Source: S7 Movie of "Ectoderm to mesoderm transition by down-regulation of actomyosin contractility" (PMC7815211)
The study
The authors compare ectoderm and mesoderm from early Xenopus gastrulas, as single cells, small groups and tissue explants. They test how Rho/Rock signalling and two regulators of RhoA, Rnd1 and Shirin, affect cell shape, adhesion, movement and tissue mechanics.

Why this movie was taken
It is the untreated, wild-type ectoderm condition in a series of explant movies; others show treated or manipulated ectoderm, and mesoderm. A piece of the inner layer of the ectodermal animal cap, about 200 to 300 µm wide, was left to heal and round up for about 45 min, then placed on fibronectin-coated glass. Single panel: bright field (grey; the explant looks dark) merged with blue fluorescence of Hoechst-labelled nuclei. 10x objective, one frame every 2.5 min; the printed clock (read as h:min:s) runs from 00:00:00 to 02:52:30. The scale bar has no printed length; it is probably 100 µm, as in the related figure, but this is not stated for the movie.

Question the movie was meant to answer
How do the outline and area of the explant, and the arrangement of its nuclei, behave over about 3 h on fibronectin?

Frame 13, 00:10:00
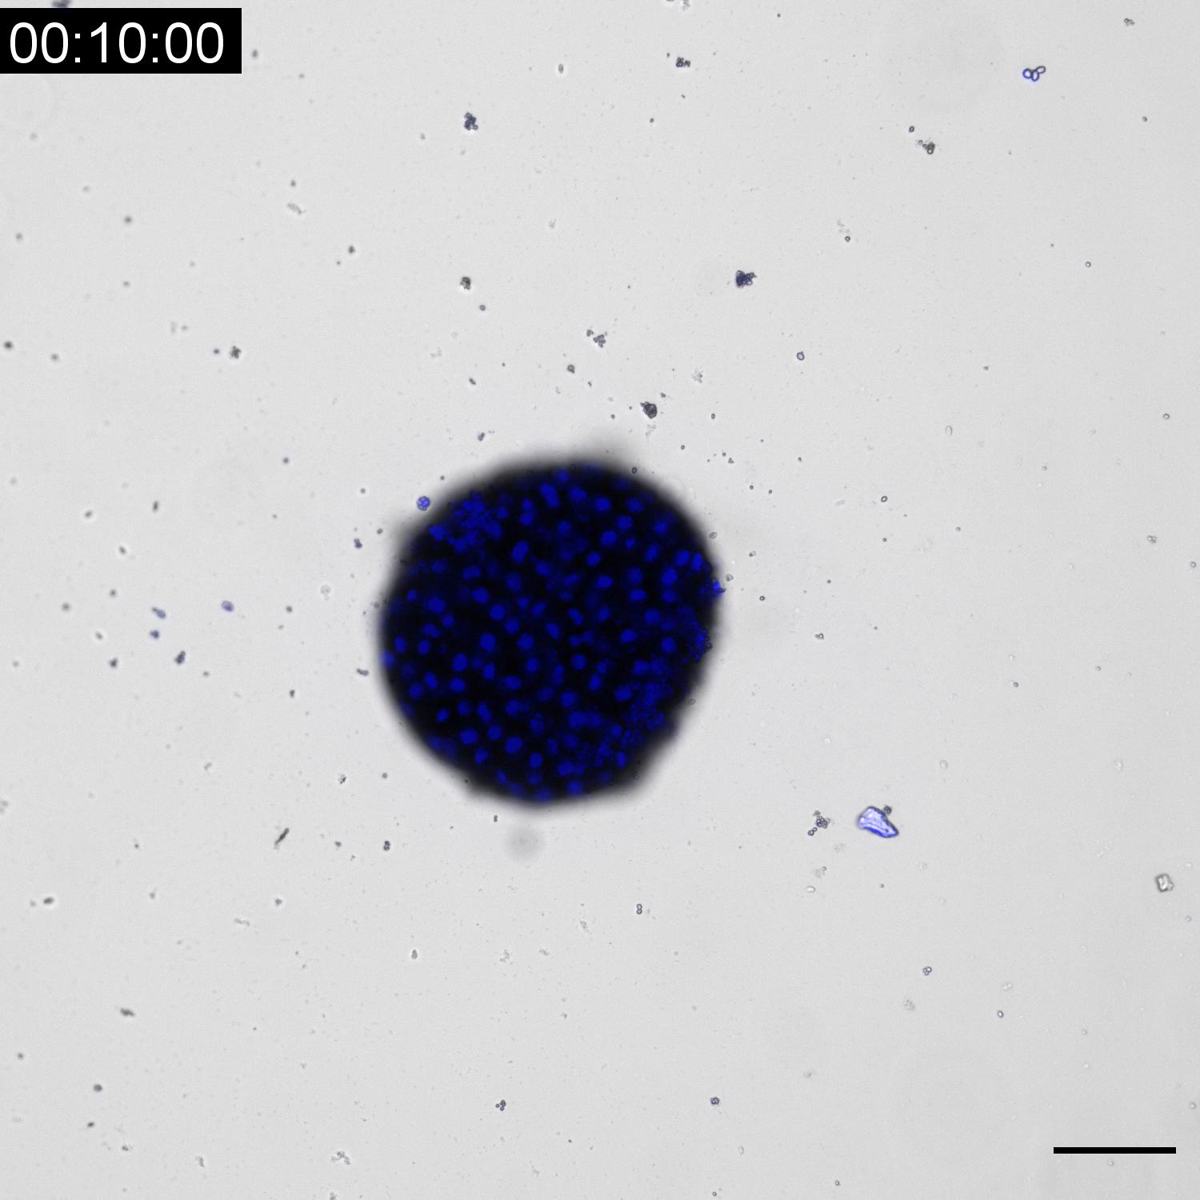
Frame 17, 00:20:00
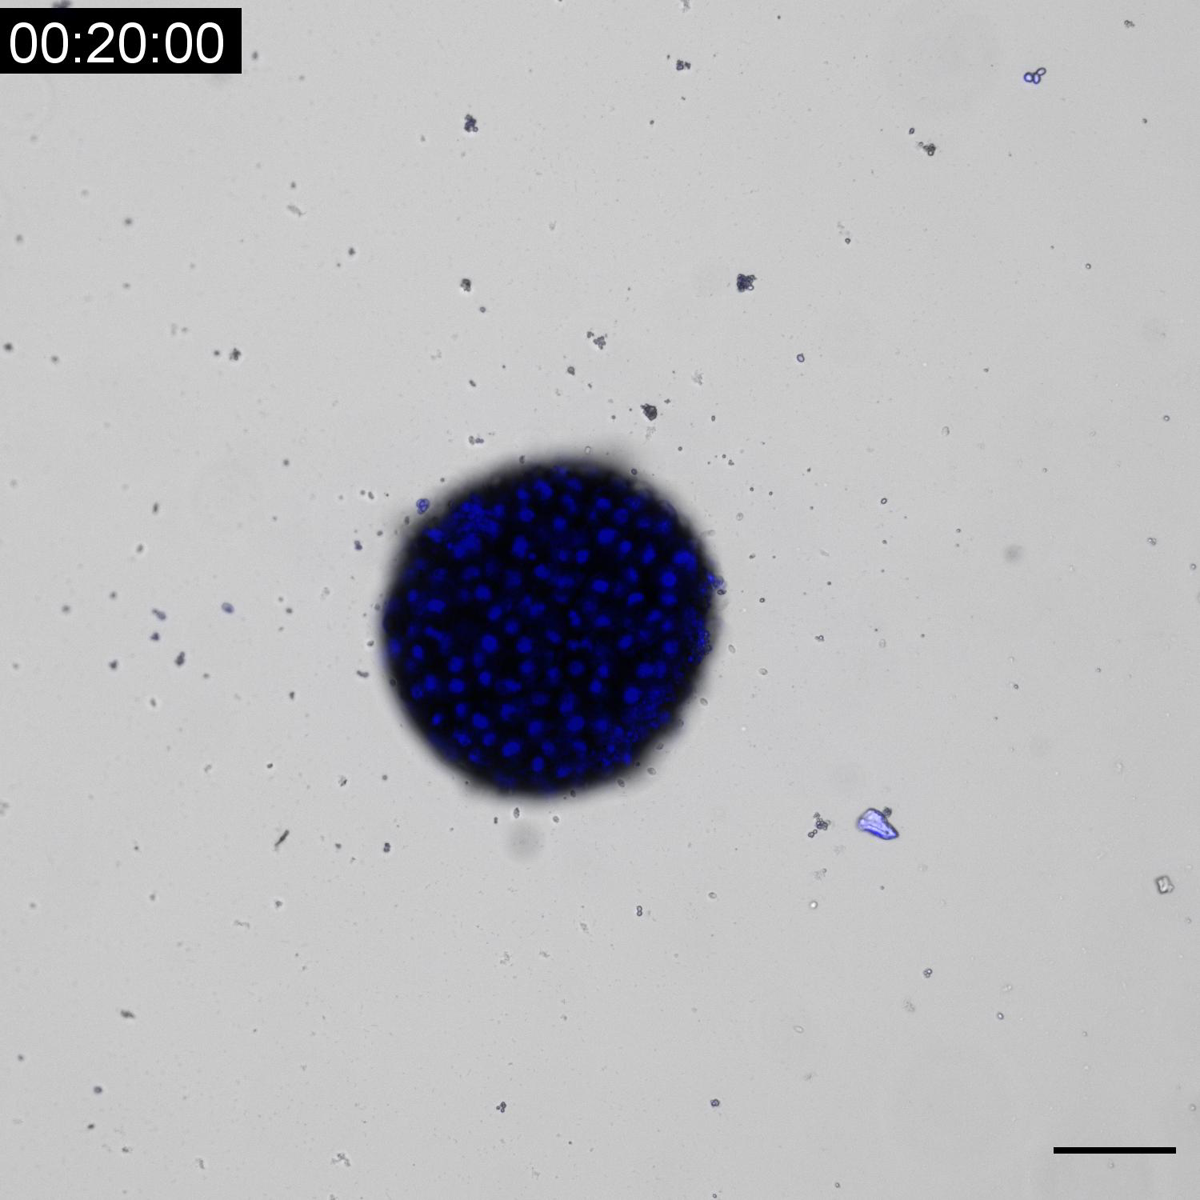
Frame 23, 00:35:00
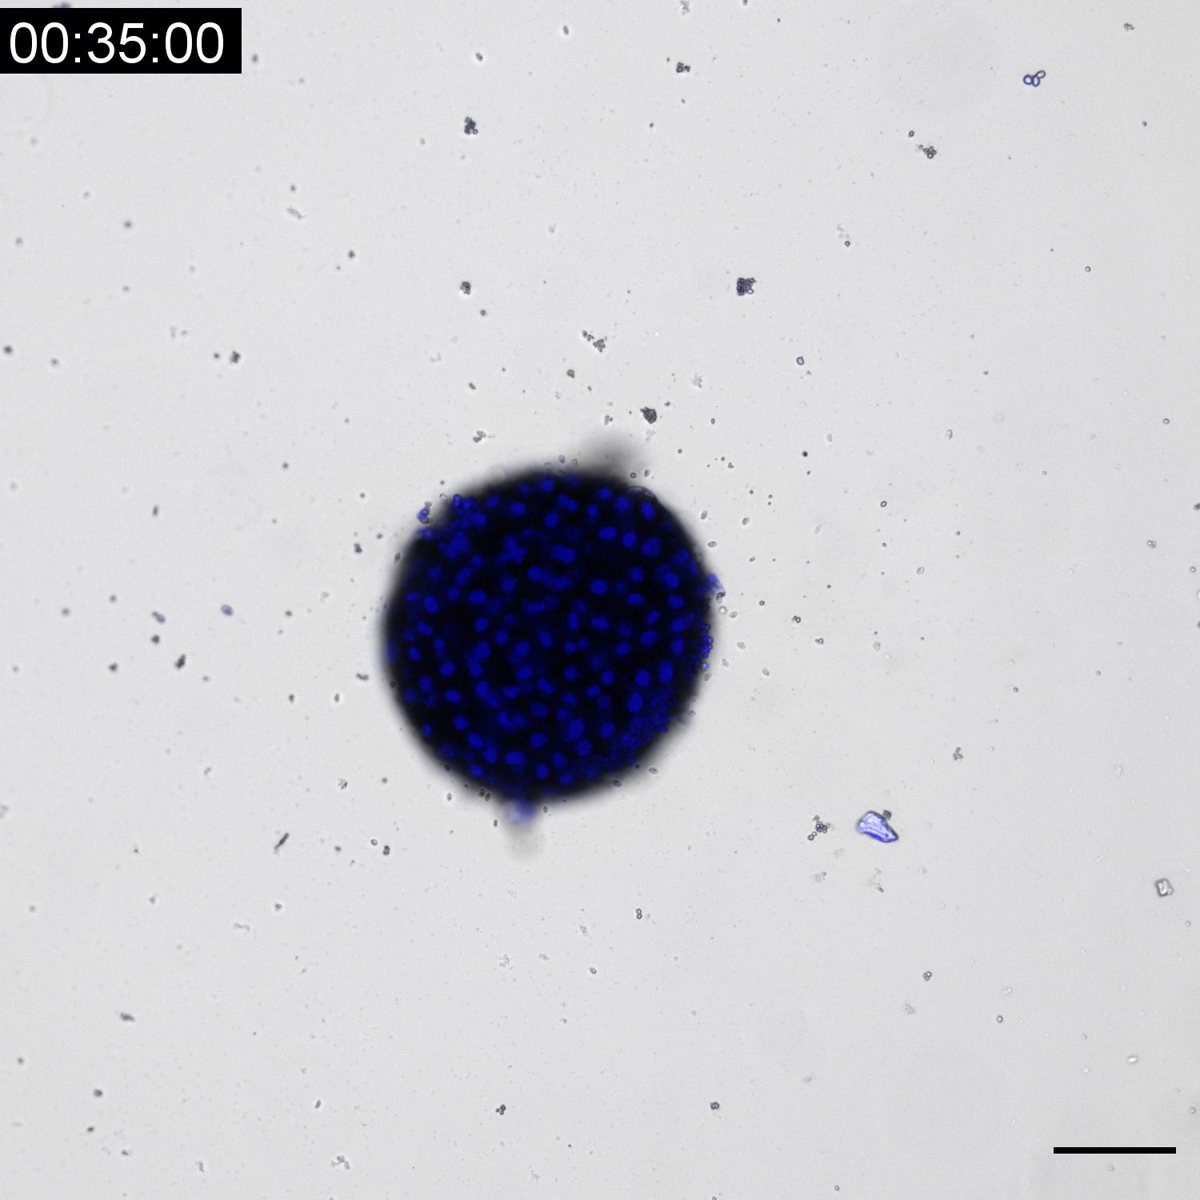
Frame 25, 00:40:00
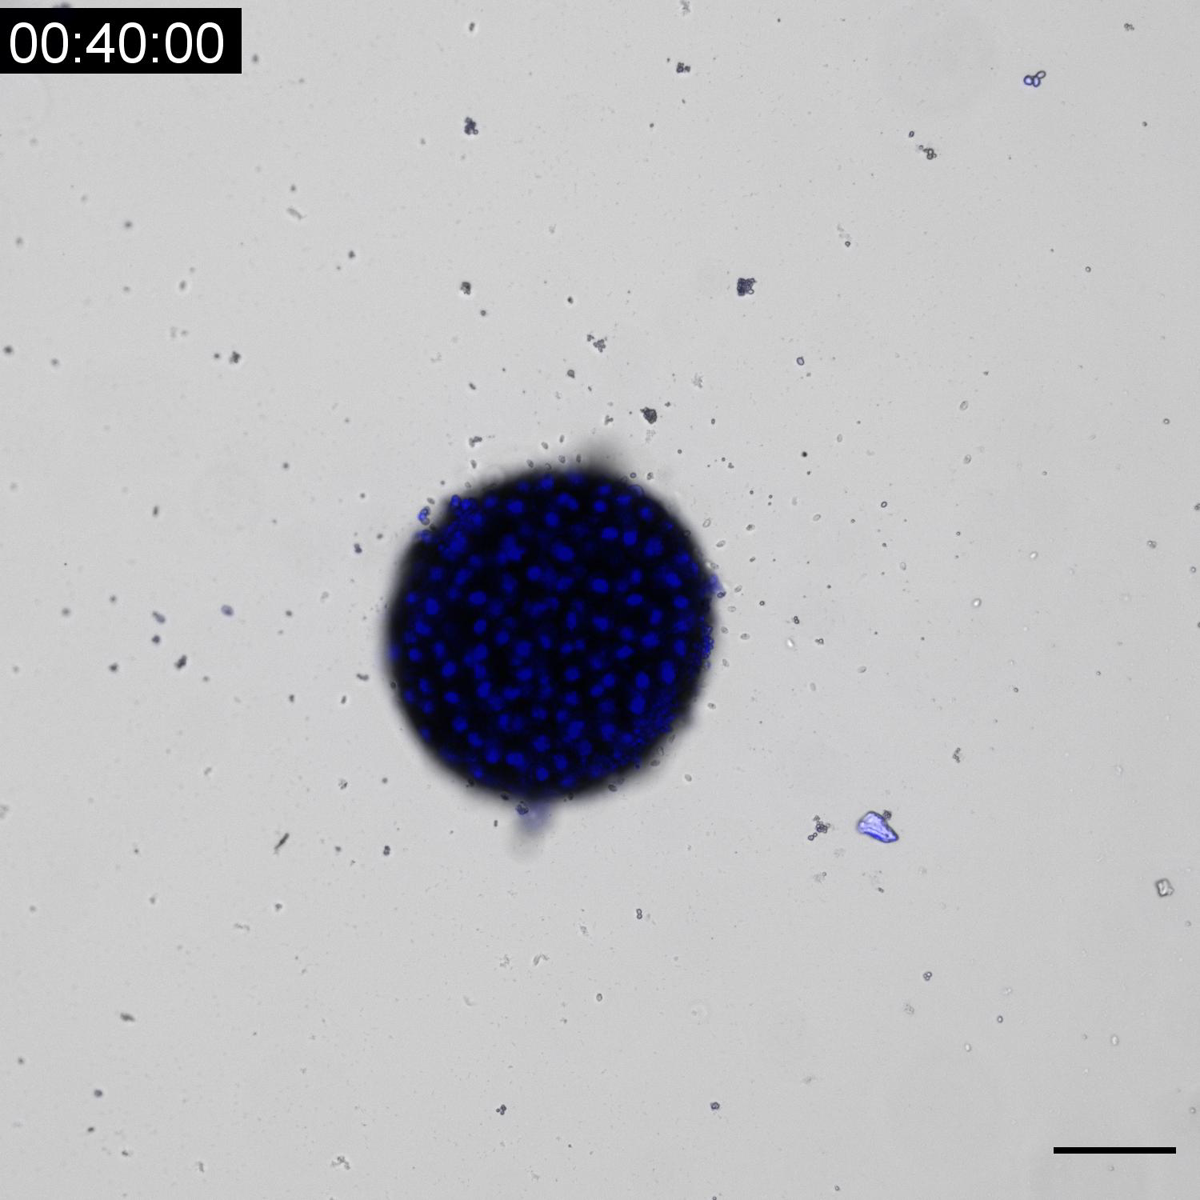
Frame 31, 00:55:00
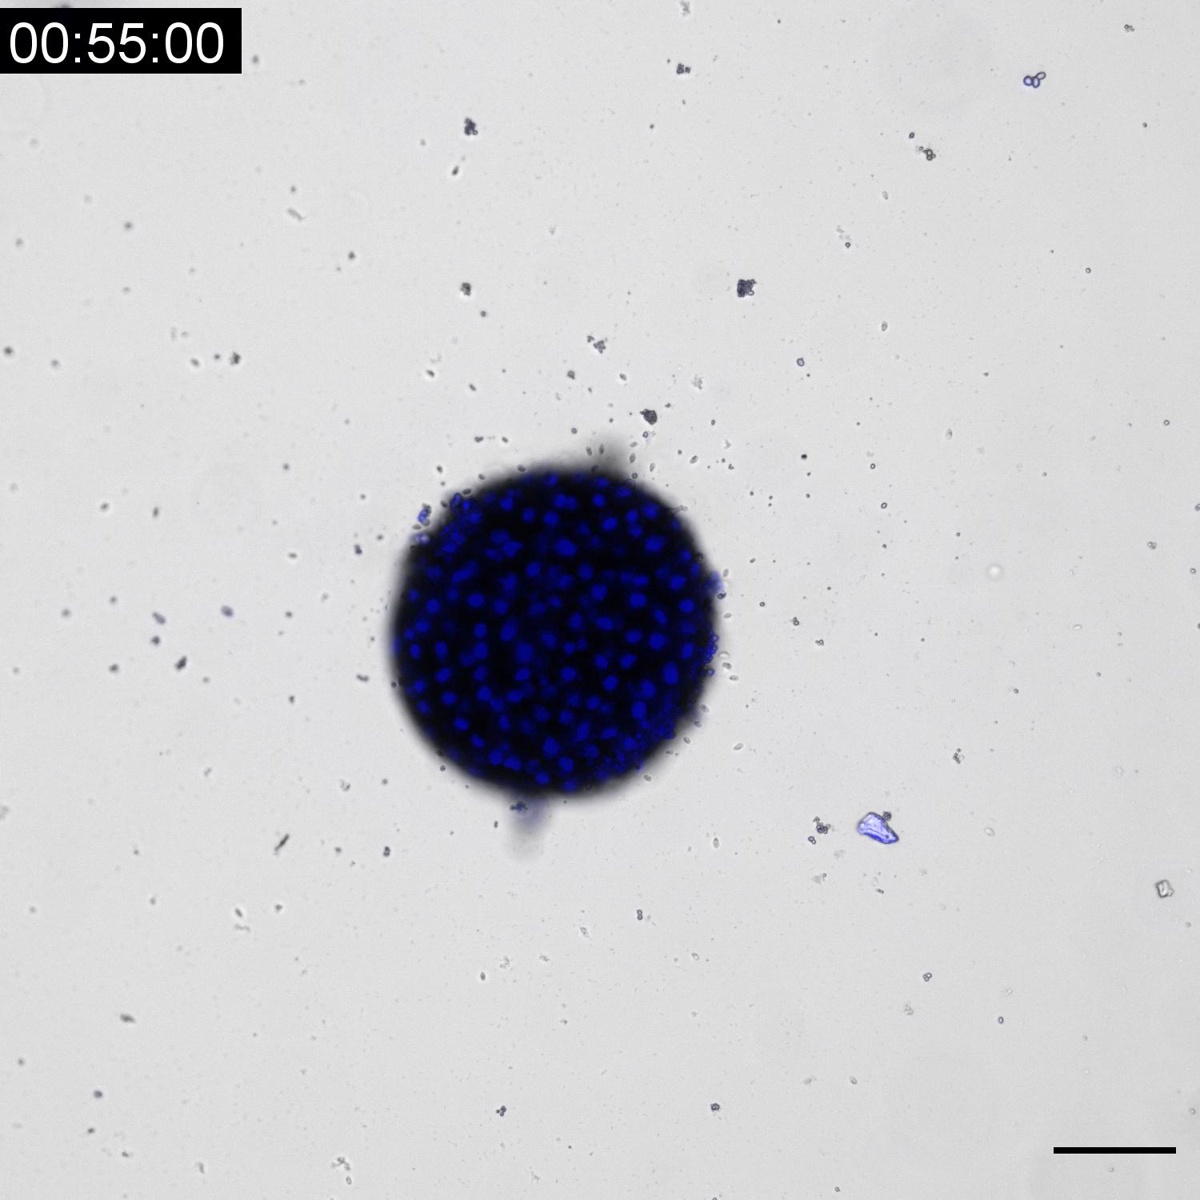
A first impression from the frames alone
The basal layer flows outward for hours while nuclear spacing holds, suggesting cells enter in the interior and leave at the rim. Seen: in nearly every interval most outer in-focus nuclei move away from the centre, averaging about 14 µm per hour at 100 µm radius (if the bar is 100 µm), while the outline first shrinks and then recovers to only about 95% of its starting area. The number in focus stays similar, with tracks starting mainly inside and ending mainly near the rim. Inference: a stretching sheet of fixed cells should thin out, so this looks like a conveyor, with deep cells or daughters inserting in the interior and cells turning up the flanks or going out of focus at the edge. Established: deep ectoderm cells intercalate radially during epiboly in the embryo, so the explant may be running a version of that behaviour under a tense surface. A compact outline would then conceal spreading at the base.

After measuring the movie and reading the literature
Frog explant's underside flows outward behind unchanged outline
In one movie of a frog ectoderm explant of a kind scored as not spreading, the nuclei on its underside move outward for nearly three hours while new nuclei appear in the interior and others fade at the rim, so outline and spacing hardly change.

What cannot be tested comes first. The movie is one optical view of one untreated explant, with no depth, no membranes, no non-adhesive glass and no block of division. The motion can be counted; its cause cannot.

The observation holds. Relative to debris on the glass, nuclei on the underside move outward at about 16-20 um/h near 100 um, slowing at the rim, in 8 of 8 sectors. The outline shrinks to 0.86 and recovers to 0.95, with number and spacing almost unchanged. A centre-independent fit gives divergence of 0.25-0.50 per h in 5 of 5 windows. Debris scale and sharpness exclude optical drift.

Exchange of nuclei is also countable. A patch bounded by the same nuclei grows 1.65-fold and goes from 58 to 94 nuclei; three overlapping shorter patches also gain. Starts exceed ends from 40 to 100 um; 84 of 135 ends lie at 120-140 um. Entry is through a broad annulus, not the centre.

The source of newcomers is less certain. Only 15 of 70 appear within 12 um of an older nucleus, whereas simulated splits do so in 26 of 33 and 27 of 34. Brightening takes about 12 min and the neighbour dims in 1 of 56. By eye, about 25 of 56 fade into a dark gap, about 10 look split-like and 21 are unclear. Insertion from depth is favoured; some division is likely. At the rim, 51 of 75 tracks fade before ending, against 33 of 158 surviving windows, as expected of cells tilting up the flank. Where they go is unseen, so a closed conveyor is inference.

Four usable treated-ectoderm or mesoderm movies also show patches gaining nuclei while the outline is nearly flat or shrinking, but mesoderm spacing widens and Shirin lacks an early rim sink. Passive sagging fits early flow; it does not fit the strongest flow at the end.

The paper plots constant area, triangle ratio near 1 and a nuclear ratio of about 1.2 for control ectoderm and says it did not spread. Fig 9, S7 and S8 Figs show end-points, not flow or turnover.

The kind is known. Confined tumour-cell aggregates flow outward at the base and upward at a pinned edge, and Xenopus deep cells enter and leave an imaged plane. What is left as new is seeing this, with counts, under a compact embryonic explant on unpatterned fibronectin. Imaging membranes in depth, on fibronectin and agarose, with division blocked, would decide.

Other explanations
1) In-layer division. For: a cycle of 1.5-2.5 h would match 0.3-0.45/h (inference); about 10 of 56 starts look split-like and 21 are unclear. Against: 15 of 70 starts within 12 um, where simulated splits give about 79%; neighbour brightness unchanged. Fast separation could evade the test, and division deeper down could feed the layer. Main source 0.25.
2) Passive sagging of a soft sphere. For: newly transferred explants; early flow is strong (0.40/h here, 1.29/h in mesoderm); mesoderm spacing widens early. Against: flow here is weakest in the middle and strongest at the end (0.25 -> 0.50/h); flattening alone should add nuclei at the rim, which is instead the sink. Main driver 0.2.
3) Contact patch growing under an overhanging body, with rim losses partly optical. For: rim blurred early; edge sharp and protrusive after about 2 h as area recovers (frame sheets). Against: losses beyond 80 um are most numerous late (52 in frames 56-78 against 31 and 35). Part of the story 0.3.
4) Surface renewal independent of fibronectin. For: deep ectoderm aggregates turn epithelial at their surface by 5 h (PMC6994656). Against: no basal flow in the passages read. 0.15.
5) Focus, magnification or tracking error. Debris and kymographs exclude it. <0.03.
6) Drift or rolling. The centre shifts about 30 um, but divergence ignores translation and 8 of 8 sectors are outward. <0.03.
(Not mutually exclusive.)

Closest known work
PMC11285874 (opened), nearest. Same: outward motion at the base, cells leaving upward at an edge that does not advance, mass conservation, about 15 um/h. Differs: S180 cell line, edge pinned by a fibronectin micropattern on gel, thin monolayer, rearward bulk flow observed. Left as new: the same surface kinematics, with nuclear counts, in a compact embryonic explant on unpatterned fibronectin; the return flow is NOT shown here.
PMC4865533 (opened): Xenopus deep ectoderm cells enter and leave the imaged plane in explants, under a superficial layer, by radial intercalation toward C3a. Same tissue and type of exchange; no radial flow or rim sink in passages read.
PMC6994656 (opened): deep ectoderm aggregates regenerate an epithelium; no basal flow in passages read.
PMC4893800 (not opened; listing): radial intercalation toward basal lamina in mouse skin.
PMC12442610 (not opened; listing): active fluid wetting of spheroids.

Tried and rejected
Focus and magnification drift, centre choice and translation: rejected. Fragmented tracks: merging and starts minus ends keep the sign. Bright-field subtraction as cause of rim fading: fading persists in raw blue, 51 of 75. Division: synthetic-split test and montage of all 56 starts: not favoured as main source, not excluded. Multi-movie run gave no output, rerun singly. Rnd1MO registration failed, unused. Shirin bar is 111 px, so speeds printed in a check are about 10% low; its patch areas in a check are corrected. The re-chosen hull of a check (47,418 um2) was discarded. Five literature searches; absence there is not proof.
Against my reading: 10 of 59 ring crossings inward; 51 interior and mid-layer tracks also end inside 120 um; 24 of 75 rim tracks do not fade; mesoderm spacing widens; Shirin lacks an early rim sink.

